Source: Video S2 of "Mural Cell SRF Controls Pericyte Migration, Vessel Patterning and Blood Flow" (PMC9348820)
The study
The authors delete the transcription factor SRF in mouse mural cells (pericytes and vascular smooth muscle cells) and study the effects in retinal vessels and in cultured cells.

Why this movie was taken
It looks at how cultured pericytes respond to the growth factor PDGFB. The cells are primary mouse brain pericytes, starved and then treated with PDGFB. Left panel: control (Ctrl). Right panel: Srf-KO, floxed Srf cells in which the gene was deleted with membrane-permeable Tat-Cre. Living cells are stained with SiR-Actin, which labels F-actin, apparently shown in green; what the blue channel reports is not stated. The label "+PDGFB" is absent in the first frame and present in the last; the time of addition is not given. The panels were recorded separately; their printed date clocks each run for 10 h, over 121 frames (about 5 min apart if evenly spaced). Scale bars 25 µm.

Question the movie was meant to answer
What do the F-actin and the cells do before and after PDGFB, and does this differ between control and Srf-KO cells?

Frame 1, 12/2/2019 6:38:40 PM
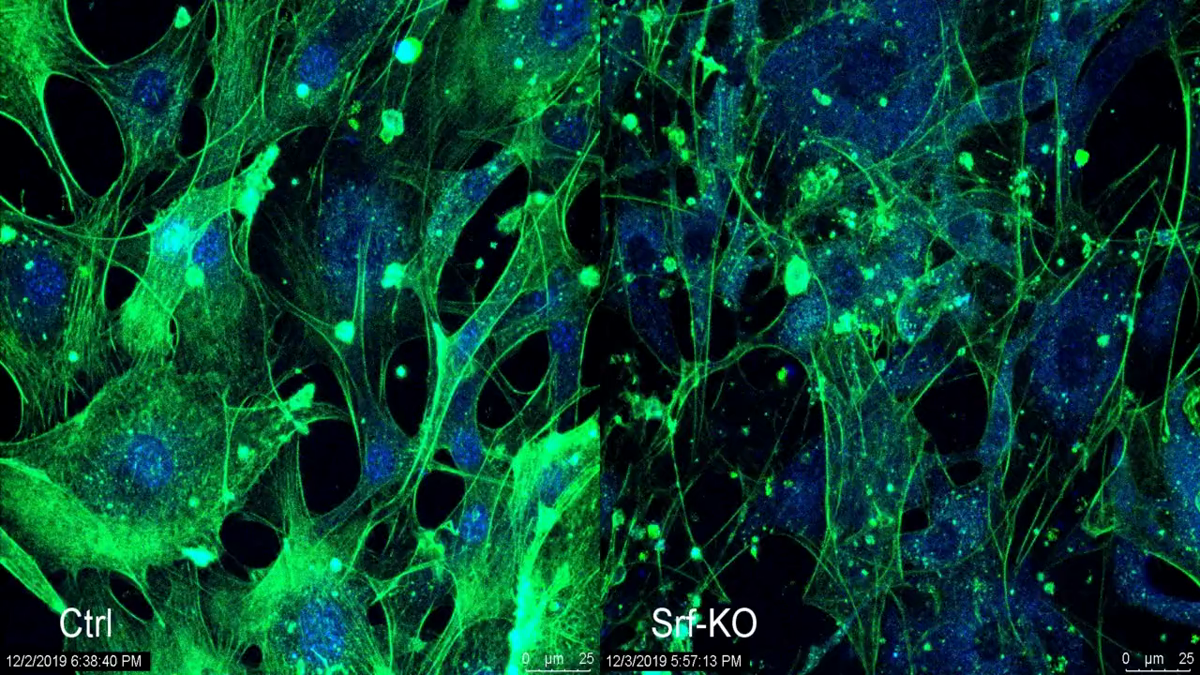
Pericytes wrap capillaries, gripping and pulling on their surroundings through actin bundles. Endothelial PDGFB recruits them by activating PDGFRβ, which in mural cells drives actin remodelling, protrusion and migration. SRF, working with its actin-sensing MRTF cofactors, is known from other cells to maintain the supply of actin and contractile proteins, and in mural cells it controls contraction and motility genes (PMC10454173). The experiment therefore asks whether pericytes lacking SRF can still mount a cytoskeletal response to PDGFB.

Here the cells are starved and not yet labelled as treated, so this is the baseline. Control pericytes form a spread, overlapping network. SiR-Actin shows parallel stress fibres across many cell bodies and thick bundles along concave edges bordering cell-free gaps, an arrangement that suggests tension held between adhesions. Cells vary, some being rich in F-actin and others nearly bare, and a few end in dense, ragged actin-rich tips that may be ruffles or retracting edges.

Srf-KO pericytes are also spread, but most bodies hold little fibrous actin. Long, thin, scattered bundles remain, along with many actin-rich clumps, possibly blebs or dying-cell remnants. This fits a reduced actin supply, although separate recordings make brightness a weaker guide than fibre organisation. The second channel marks control nuclei but also fills the cytoplasm of actin-poor cells in both cultures, so its meaning remains uncertain.

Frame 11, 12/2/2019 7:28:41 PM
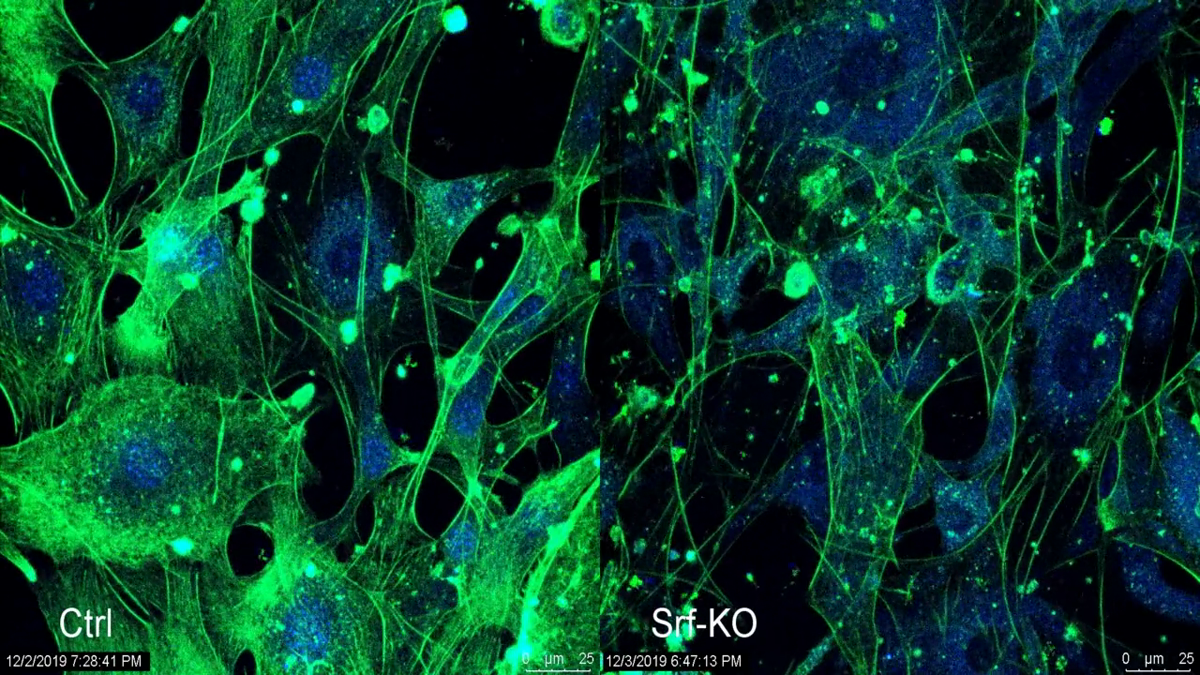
Control pericytes are pulling back and letting go of neighbours while still unlabelled for PDGFB, so this looks like the contractile unrest of a starved, tensioned culture rather than a response to the factor. Within about 10 minutes, a fibre-rich cell area at the top gives way to a large gap and a rounded, actin-rich cell appears beside it. That speed suggests lost adhesion followed by recoil, probably driven by myosin; the rounded cell may be the one that withdrew. Bordering cells then hold taut, concave edges with fewer further changes. The large cell's ragged tip collapses more slowly into a smooth knob, favouring retraction over ruffling there.

Srf-KO pericytes mostly keep their long, thin bundles in place. Centrally, some cytoplasm withdraws, a gap opens and a curved actin rim forms, so they can still remodel locally.

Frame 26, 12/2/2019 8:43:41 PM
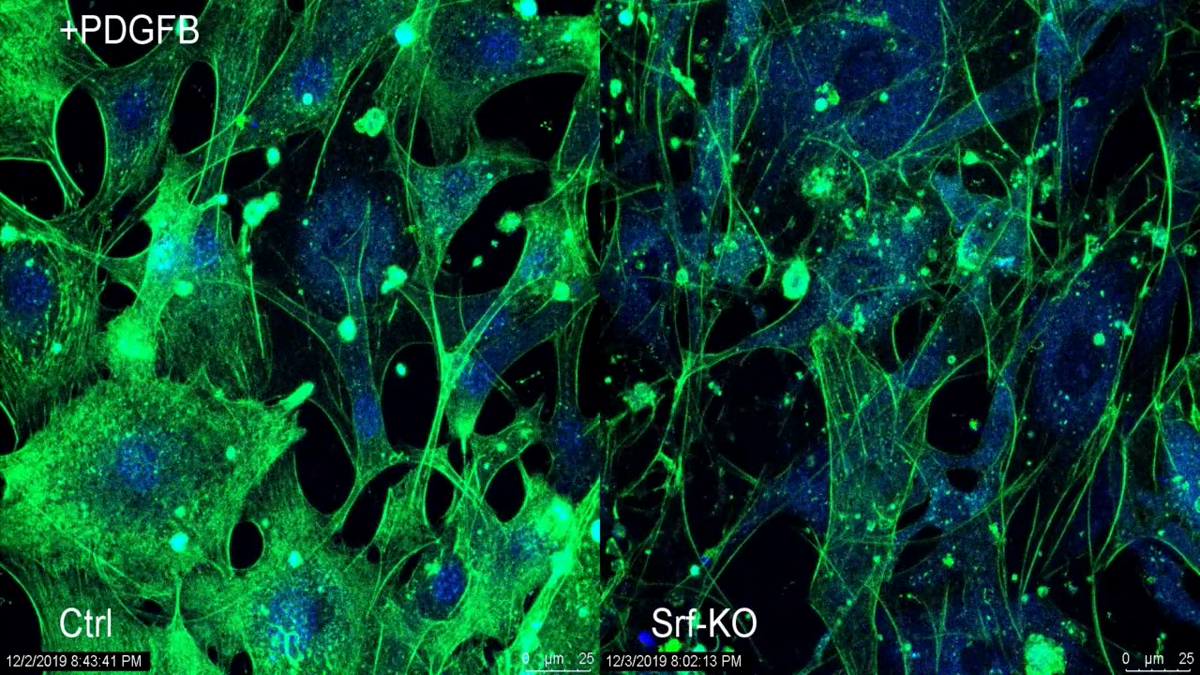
PDGFB has probably only just arrived, since its label first appears at 8:33, so most of this interval still shows baseline motility. The control pericytes are now spreading as well as retracting. The rounded cell at the top flattens by about 7:53, then extends across much of the gap, and this starts before the label. It could be recovering from detachment or finishing mitosis; no sister cell is identifiable.

In the centre, another control pericyte slowly withdraws its tail. Actin gathers into a tapering cone, the attachment to the cell below gives way, and the nucleus shifts the opposite way, as in myosin-driven rear release. The large control cell grows a serrated edge beside its knob, suggesting renewed local protrusion.

Srf-KO pericytes keep most of their long bundles. One central cell thins into strands as holes open, and an actin-rich rounded mass appears below, so they remodel mainly by local withdrawal. No distinct PDGFB response is yet separable in either culture.

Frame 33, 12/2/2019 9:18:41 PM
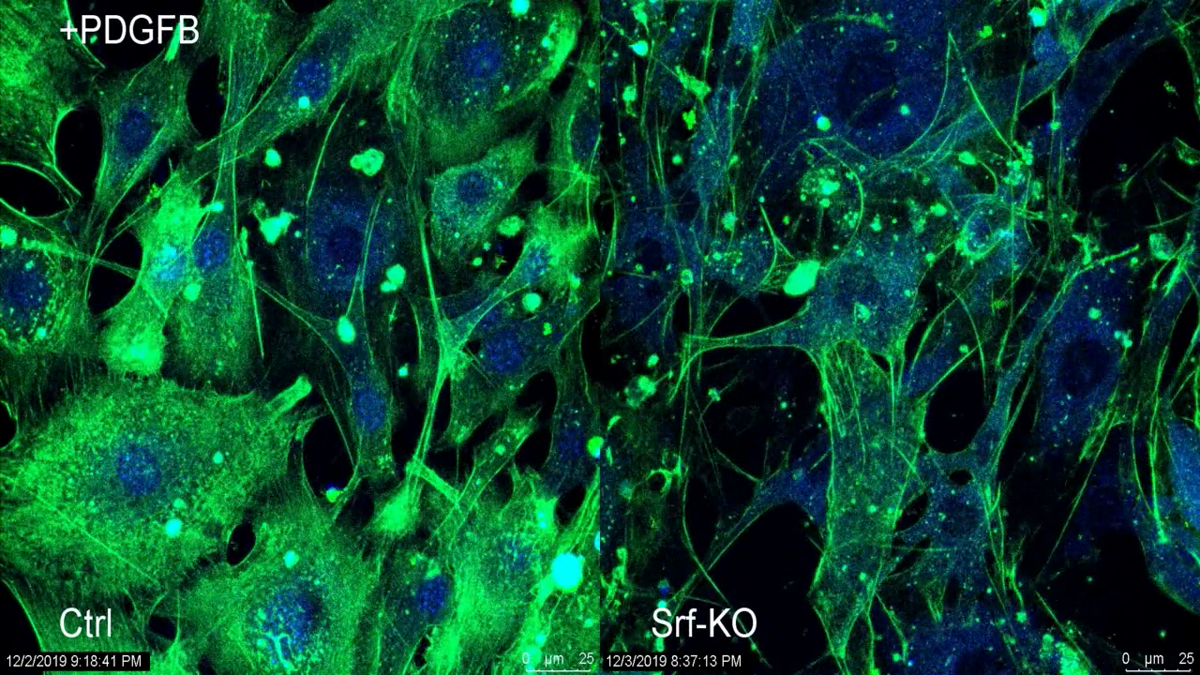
Control pericytes now show the first change that could plausibly be a PDGFB response: a shift towards broad spreading, about 20 to 45 minutes after the label appeared, that cuts cell-free space from about 16% to 7% of the field. The small triangular cell near the upper gap loses its drawn-out lower tail and becomes polygonal. Its neighbours send diffuse, actin-containing sheets into that gap and others, shrinking or closing them. The cell with the tapering cone also broadens around its displaced nucleus. Such sheets fit Rac-driven branched actin assembly, known downstream of the PDGF receptor in smooth muscle cells (PMC4172730), but Rac is not seen here. Straight bundles become less distinct as this happens, and one lets go at one end and recoils into a thick, blunt stub.

Srf-KO pericytes are not silent. Their motion also jumps at the same delay, with gaps narrowing briefly around 9:00 and then reopening. At the upper right, a thick bundle bordering a gap loses its upper end between 8:58 and 9:03 and shortens, and the gap widens; a central cell draws into taut, fibre-lined arms, and a faint sheet spreads at the left edge. The timing suggests that they sense PDGFB but answer with more release than lasting spread. A focus shift or the disturbance of adding PDGFB may contribute in both cultures, but not readily to the progressive control spreading.

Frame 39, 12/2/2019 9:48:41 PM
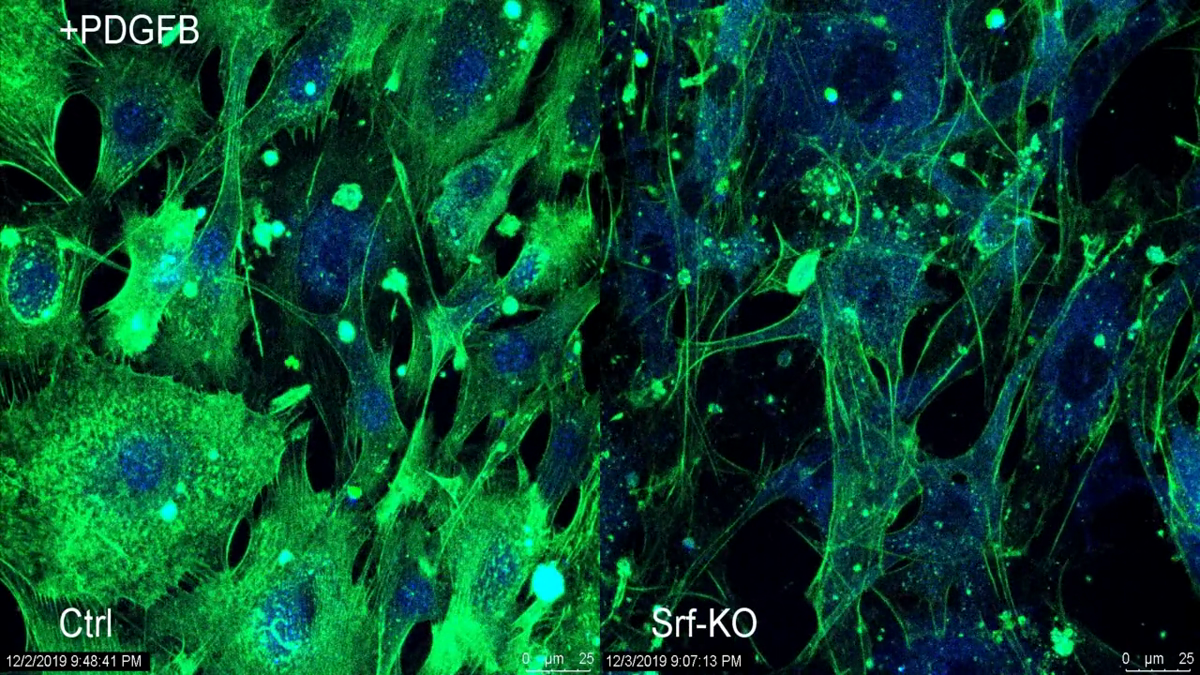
Control pericytes now mix spreading with edge withdrawal, so about an hour after the PDGFB label appeared the response looks like continued remodelling rather than uniform expansion. The large cell gradually draws back from its bordering cells and stubby knob, and its margin becomes spiky. Those spikes are probably retraction fibres still anchored to the substrate, though filopodia are possible. Its actin also looks more punctate, with no clear gain in stress fibres. The actin-rich cell above narrows, while a cell at the left edge gathers F-actin into a rim close around its nucleus, suggesting local contraction.

Near the lower centre, the recoiled thick bundle loses its discrete shape as irregular, actin-rich edges appear there. Its filaments may be disassembling or being reused, but new assembly cannot be distinguished here.

Srf-KO pericytes change less: the central fibre-lined arms and most long bundles persist, and the large gaps remain open. Their actin network therefore still holds cell shape, without matching the control's widespread edge remodelling.

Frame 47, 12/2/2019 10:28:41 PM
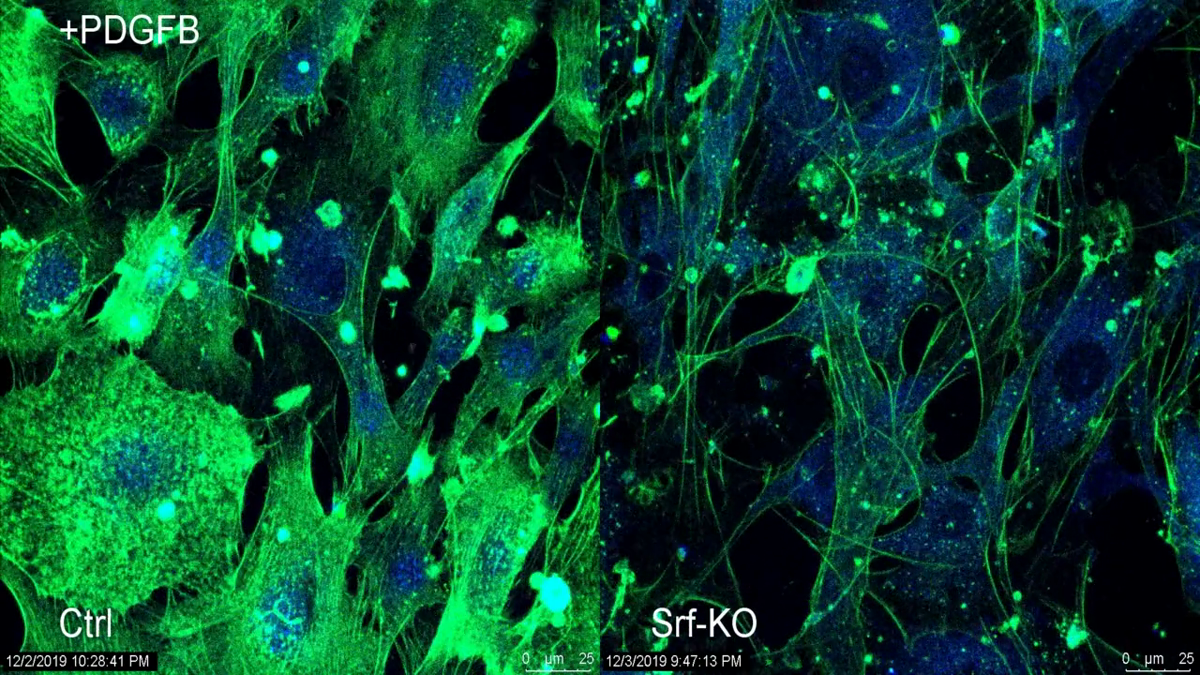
Control pericytes are now breaking tense links and elongating, so the response looks more migratory than simply spreading. At the star-shaped actin hub, the strand to the cell below thins and parts by about 10:03; the lower side gathers into a dense, blunt mass and the hub compacts. A fibre-lined process then becomes distinct down and to the left of the hub, and the nucleus moves into it by 10:23 as the long upper bundle detaches and shortens. This suggests myosin-driven release followed by nuclear translocation. The polygonal cell above becomes a spindle as a gap opens beside it, and the large cell keeps withdrawing, its spikes largely gone. PDGFRβ signalling promotes mural-cell migration in other work, but similar releases preceded the label, so cause remains unproven.

Srf-KO pericytes mostly hold position. Their long bundles bend or shift modestly and central openings widen slightly, without comparable release and relocation.

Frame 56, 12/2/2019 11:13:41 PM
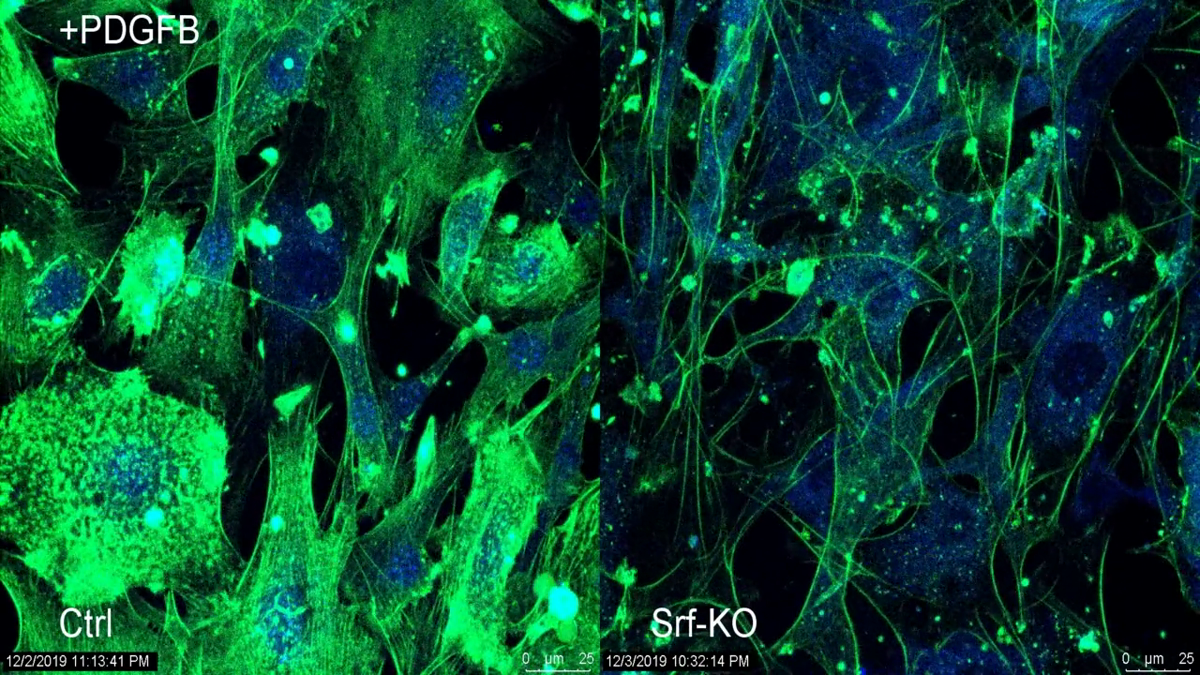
About two and a half hours after the PDGFB label appeared, control pericytes are still moving by coupled extension and release. In the centre, a nucleus travels about 25 µm down and to the left in 45 minutes, within a narrow process that thins behind it, consistent with actomyosin-driven translocation. It comes to lie beside a Y-shaped pericyte whose own nucleus stays in place. The nearby spindle cell pulls in its long upper tip and becomes compact as the gap beside it enlarges. The large cell parts from its upper and right-hand neighbours, leaving smooth, rounded margins. Its coarse, punctate F-actin now concentrates towards the edge, suggesting lost adhesion and cortical gathering rather than stress-fibre assembly. The fibre-rich cell beside it keeps long, aligned bundles between widening gaps. Meanwhile, an upper-left pericyte broadens across one gap while another opens wider, so spreading persists locally.

Srf-KO pericytes largely stay put, but they are starting to fill space: actin-poor cytoplasm advances into the large upper-right gap, and total cell-free area falls from about 24% to 20% of the field even as some central openings persist. Slow protrusion therefore does not require SRF. Their bundles look sharper at the end, but a focus shift could explain this, so it is weak evidence for new actin assembly.

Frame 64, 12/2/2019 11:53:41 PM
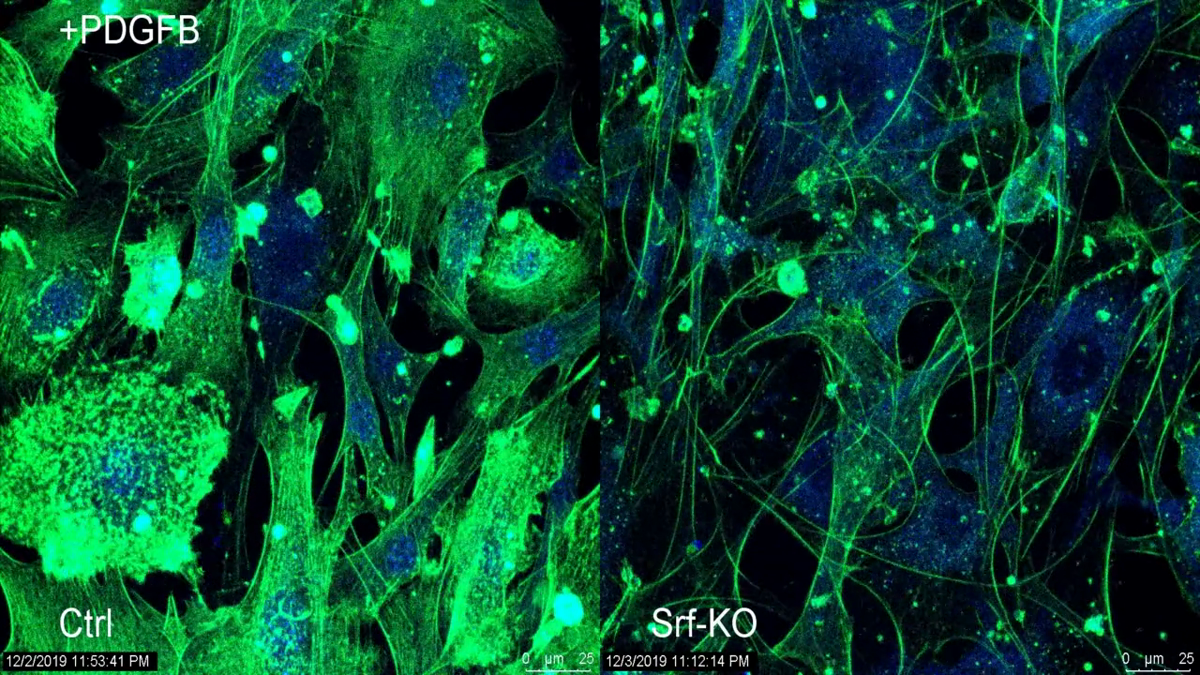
Control pericytes are still letting go and re-spreading about three hours after the PDGFB label appeared, but different cells now lead. The large cell, smooth-edged at 11:13, loses its upper knob and frays into short, actin-rich spikes by about 11:33, while its lower right margin pulls inward and the gap there widens. The spikes are probably retraction fibres where the cell withdraws, though those on its upper side could be small protrusions. Its actin stays coarse and punctate, with no new stress fibres. The actin-rich cell above draws in its lower spikes and compacts, and neighbours spread thin, fibre-bearing sheets into the gap beside it, so space given up by one cell is taken by others.

The central cell whose nucleus had been travelling changes direction. Its nucleus turns back upward by about 17 µm while the cell spreads a thin sheet along the flank of the Y-shaped neighbour, and its tether to the cell on the right parts by 11:53 and shortens to a knob. New protrusion before the release suggests repolarisation rather than a blocked rear. On the Y-shaped neighbour, whose nucleus has not moved, a dense actin clump at the fork lengthens into a plug; it may be an attached remnant.

Srf-KO pericytes keep their long bundles and change slowly, with cell-free area falling a little further, so actin-poor cells are still creeping into gaps.

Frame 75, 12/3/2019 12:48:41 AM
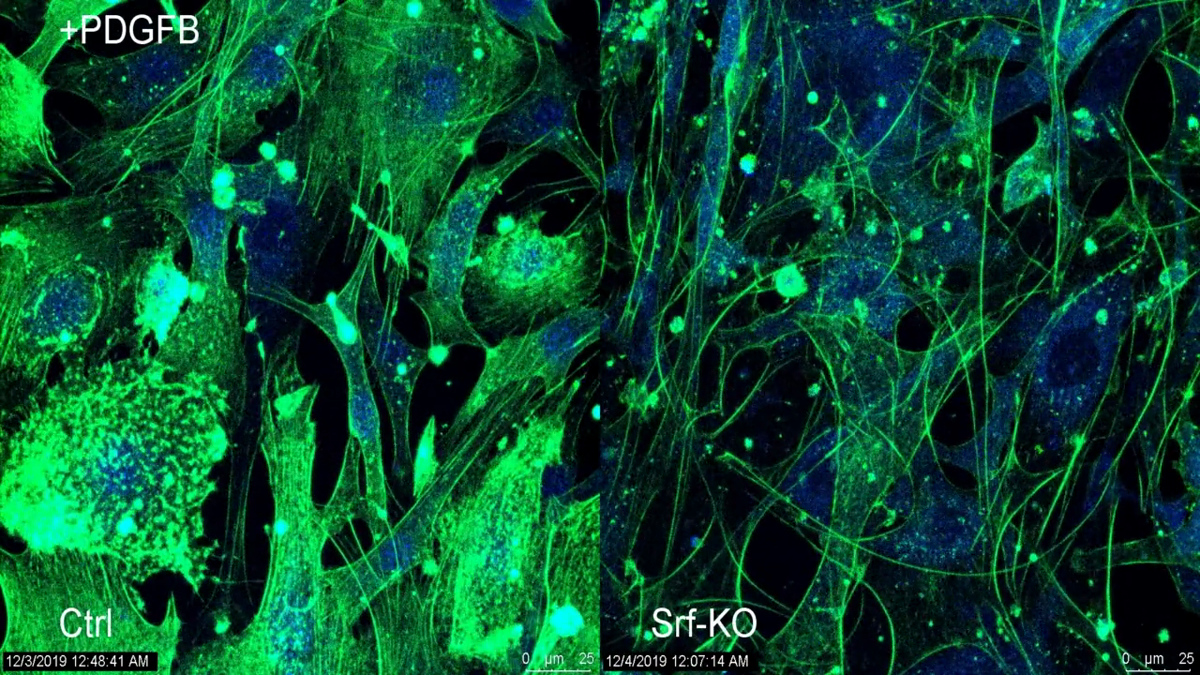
Control pericytes are still trading space about four hours after the PDGFB label appeared: some spread into gaps as others withdraw, so remodelling has not given way to a uniform contractile or spread state. At the upper right, cells progressively close a gap with thin, F-actin-bearing sheets, while the compact pericyte below spreads radial fibres as cell-free space widens around it. In the lower centre, an elongated pericyte develops clearer parallel bundles along its axis, and thin strands span an opening gap, probably adhesions holding under tension. The central cell whose nucleus turned back now pauses: the nucleus moves only about 4 µm while the lower end of the cell is drawn into a long, thin tail, suggesting a rear still anchored. The Y-shaped neighbour stays in place with its actin plug at the fork. The large cell's F-actin coarsens from dots into short, worm-like aggregates and its lower edge frays, favouring cortical disorganisation and withdrawal over stress-fibre assembly.

Srf-KO pericytes keep their long bundles while their gaps go on narrowing, from about 17% to 14% of the field. A spiky actin-rich structure appears at the upper right as one nearby opening fills and another widens, so local protrusion persists without SRF.

